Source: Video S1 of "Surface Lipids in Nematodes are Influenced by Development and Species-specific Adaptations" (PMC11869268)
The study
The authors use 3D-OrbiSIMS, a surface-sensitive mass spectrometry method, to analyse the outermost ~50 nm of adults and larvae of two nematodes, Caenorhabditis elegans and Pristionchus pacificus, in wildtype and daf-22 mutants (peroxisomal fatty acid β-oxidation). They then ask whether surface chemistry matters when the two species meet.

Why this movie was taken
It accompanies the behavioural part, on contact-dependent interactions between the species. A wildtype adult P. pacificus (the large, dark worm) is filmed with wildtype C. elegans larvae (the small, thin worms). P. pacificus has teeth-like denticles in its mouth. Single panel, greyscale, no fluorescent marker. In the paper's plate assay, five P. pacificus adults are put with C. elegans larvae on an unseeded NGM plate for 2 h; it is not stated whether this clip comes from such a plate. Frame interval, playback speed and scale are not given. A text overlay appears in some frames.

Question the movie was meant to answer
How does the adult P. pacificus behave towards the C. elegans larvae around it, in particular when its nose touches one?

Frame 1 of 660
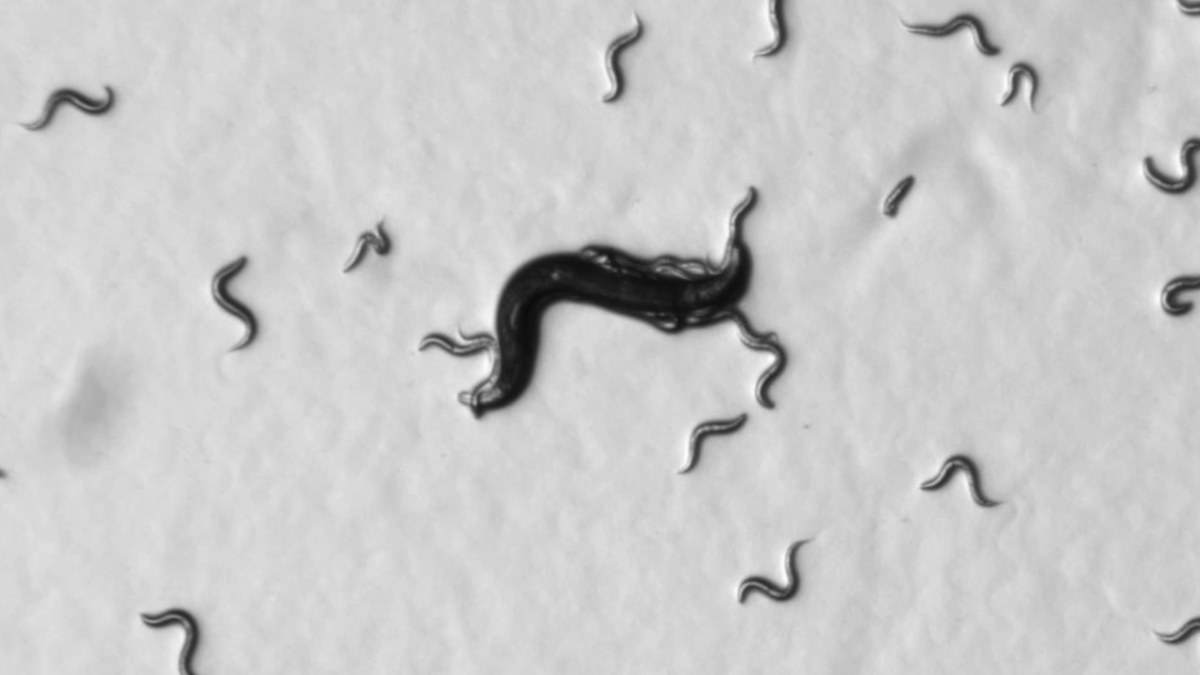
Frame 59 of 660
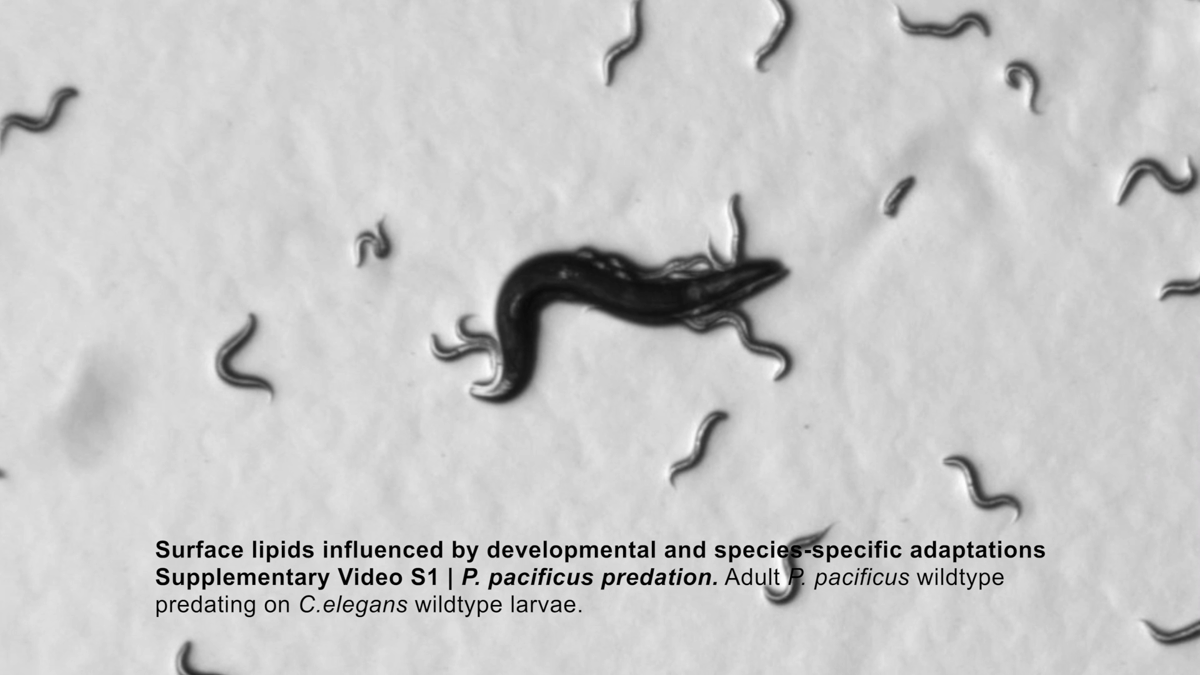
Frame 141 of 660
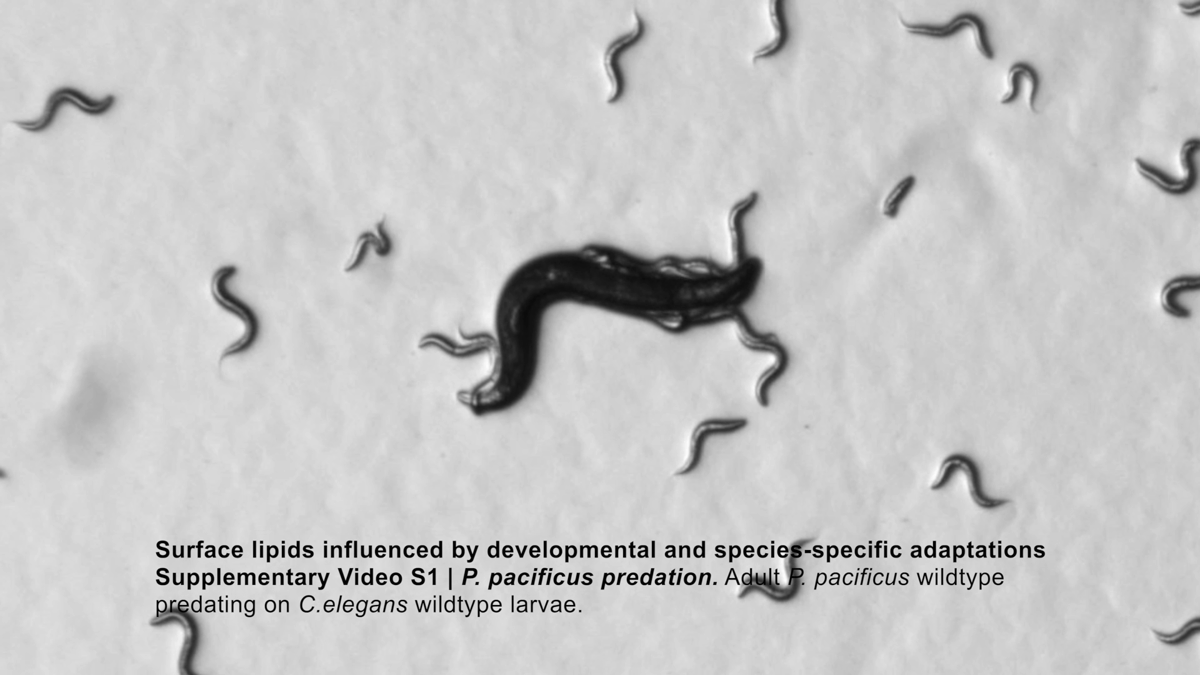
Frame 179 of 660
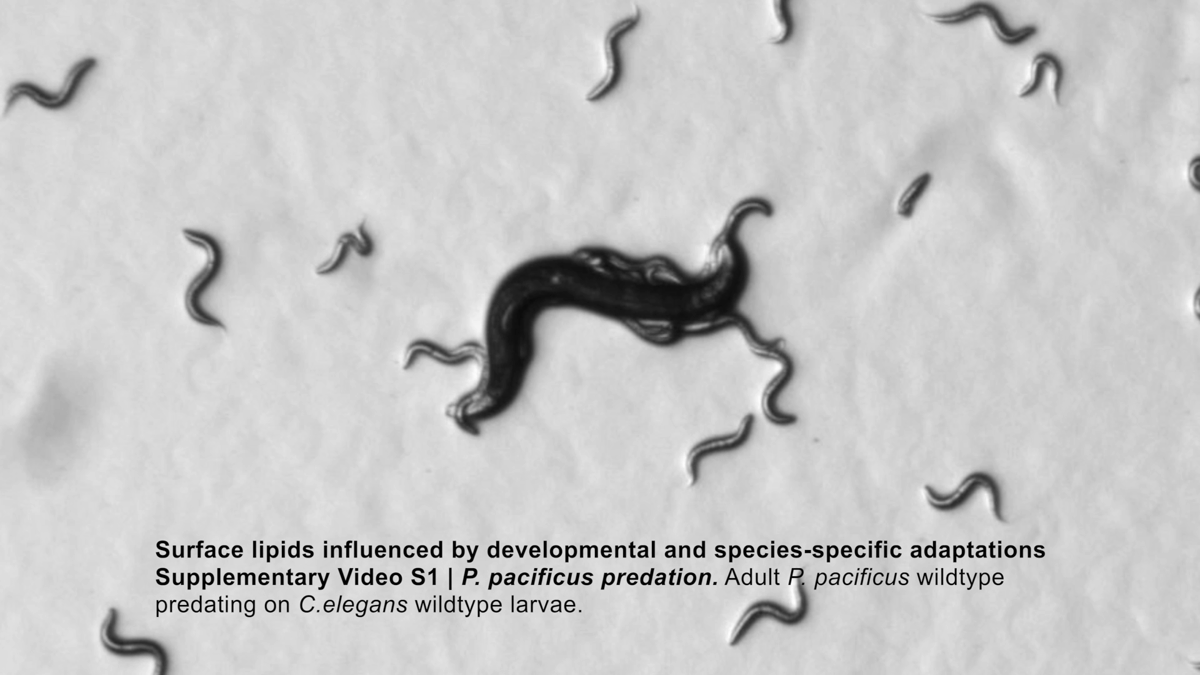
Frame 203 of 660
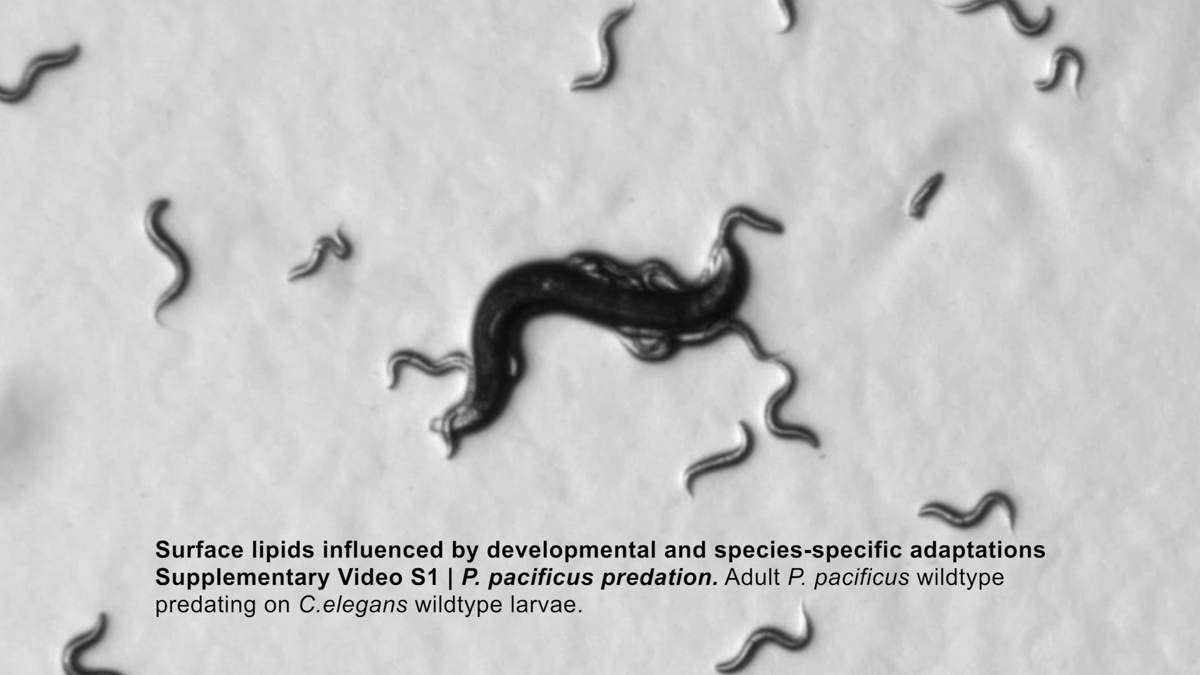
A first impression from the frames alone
The nose passes very close to one larva without stopping, then commits to another. Frames, in true order: the head draws in from full stretch and by about 111 its tip dips to the base of the lower larva. It moves on, crosses to the other side and stays on the upper larva from about 147. If the first approach was a true touch, this is a paired rejected and accepted contact in one animal, which is the decision the study asks about. Inference: the difference could lie in surface cues, contact angle, prey region touched, or simply in the first being a miss.

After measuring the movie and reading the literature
A nose swing past prey, not clear rejection
In one head swing by one predatory worm, the mouth tip passes a larva without being seen to reach it, while another larva lies in between, and then comes to lie on a second larva and stays there, so the clip does not show one prey being touched and refused.

The question is whether this predator touched one C. elegans larva, refused it, and then attacked another. Two tests that the claim needs cannot be run: height (touch or overlap) and tooth movement. The head movement is real; the refusal is not shown. Everything rests on one swing by one animal.

The order of frames comes first, because the clip is edited. Self-similarity shows that frames 1-75 are the reverse of about 77-151 and that the ending is also played back in reverse (5 of 5 mirror pairs r at least 0.998, control 0.962). In 79-151, 5 of 5 cropped larvae crawl with the tapered tail trailing, and there is no break at 151. One larva later moves tail first for a while, which I read as ordinary backward crawling. The first reader's order is therefore right, but the similar dip at frame 37 is the same event shown backwards.

In that event the nose withdraws and bends down, is lowest at 115-117 (not 111), swings up, and overlaps the upper larva in 35 of 35 frames viewed from 147 to 549. This is compatible with a bite or grip, but teeth are not visible, other larval ends lie beside the nose for part of the time, and the larva still changes posture late on.

The "first touch" fails on anatomy. A third larva lies along the lower side of the head. Its pointed tip is separate from the blunt nose in 21 of 21 kept frames from 75 to 115; in small stills it looks like the nose. The nose tip came no nearer than about 21 px to the lower larva's segmented free part, a little over one larval width; masking makes this an upper bound. The lower larva meets the head behind the nose. Against my reading, only about 3 px separate it from the lower edge of head plus third larva at 113-117, and no gap is resolved. The reader's refutation test is thus only partly met: no clear agar gap, but no demonstrated nose contact.

The two larvae also differed in position: the upper one already lay against the head before the nose reached it. A swing ending at a larva within reach needs no prey choice. A better candidate for "touched but not held" is the third larva, but its overlap is side-on and its height unknown.

The paper quantifies only corpses and cites nose contact as the trigger; its supplement adds one still of this movie. The nearest paper opened says nose contact can initiate tooth activity, with touch and chemical senses involved. Nothing here bears on surface lipids. I score it low.

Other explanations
1. The nose touched the THIRD larva (underside of the head, about 91-119) and moved off without holding it, then stayed on the upper one. About 17%. FOR: that larva overlaps the lip region for many frames. AGAINST: it lies lengthwise along the head and moves with it, so this is side-on overlap; height and mouth opening are unresolved.
2. True touch and rejection of the lower larva, the first reader's idea. About 9%. FOR: unresolved gap of about 3 px at 113-117. AGAINST: that edge belongs to the head side or third larva; the tip itself is about 21 px away as an upper bound.
3. Failed bite on either larva. About 4%. No jerk or wound was noticed, but teeth are not visible here.
4. Playback artefact. Judged excluded for 76-151, despite one larva moving tail first later; it does explain the apparent repeat at frame 37.
Surface chemistry as the cause: untestable here.

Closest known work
Nearest: PMC12867699 (opened, passages; preprint PMC11974876, passages): nose contact CAN initiate tooth activity; touch and chemical senses both contribute to prey detection; automated search, biting and feeding states. Same: nose contact as the decision point. Differs: states and corpse counts, no paired touched-and-left case in the passages read.
PMC5677172 (opened, passages): 10-min assays score biting, killing and feeding separately. Differs: non-biting contacts are not listed.
PMC11957542 (opened, passages): adult C. elegans rarely die from one bite and escape most. Differs: adult prey.
PMC10721034 (opened, passages): S2 Movie, nose contact and a probable bite between Pristionchus strains. Differs: conspecific prey.
Left as new: nothing established.

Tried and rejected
Nose-to-larva distance with a 5 px dilated mask: pinned at the fringe. Bright-gap line scoring: fails on visibly separated frames; only its distance column is used, as an upper bound. Head-underside to larva distance: kept only to say the gap is unresolved, because its upper edge can be the third larva. Frame 37 as a second independent pass: reversed copy. Reversed playback of 76-151: rejected on 5 of 5 larvae and continuity; one larva moving tail first later is the exception. Literature searches showed no abstract reporting per-contact acceptance of larvae; this is not proof of absence.

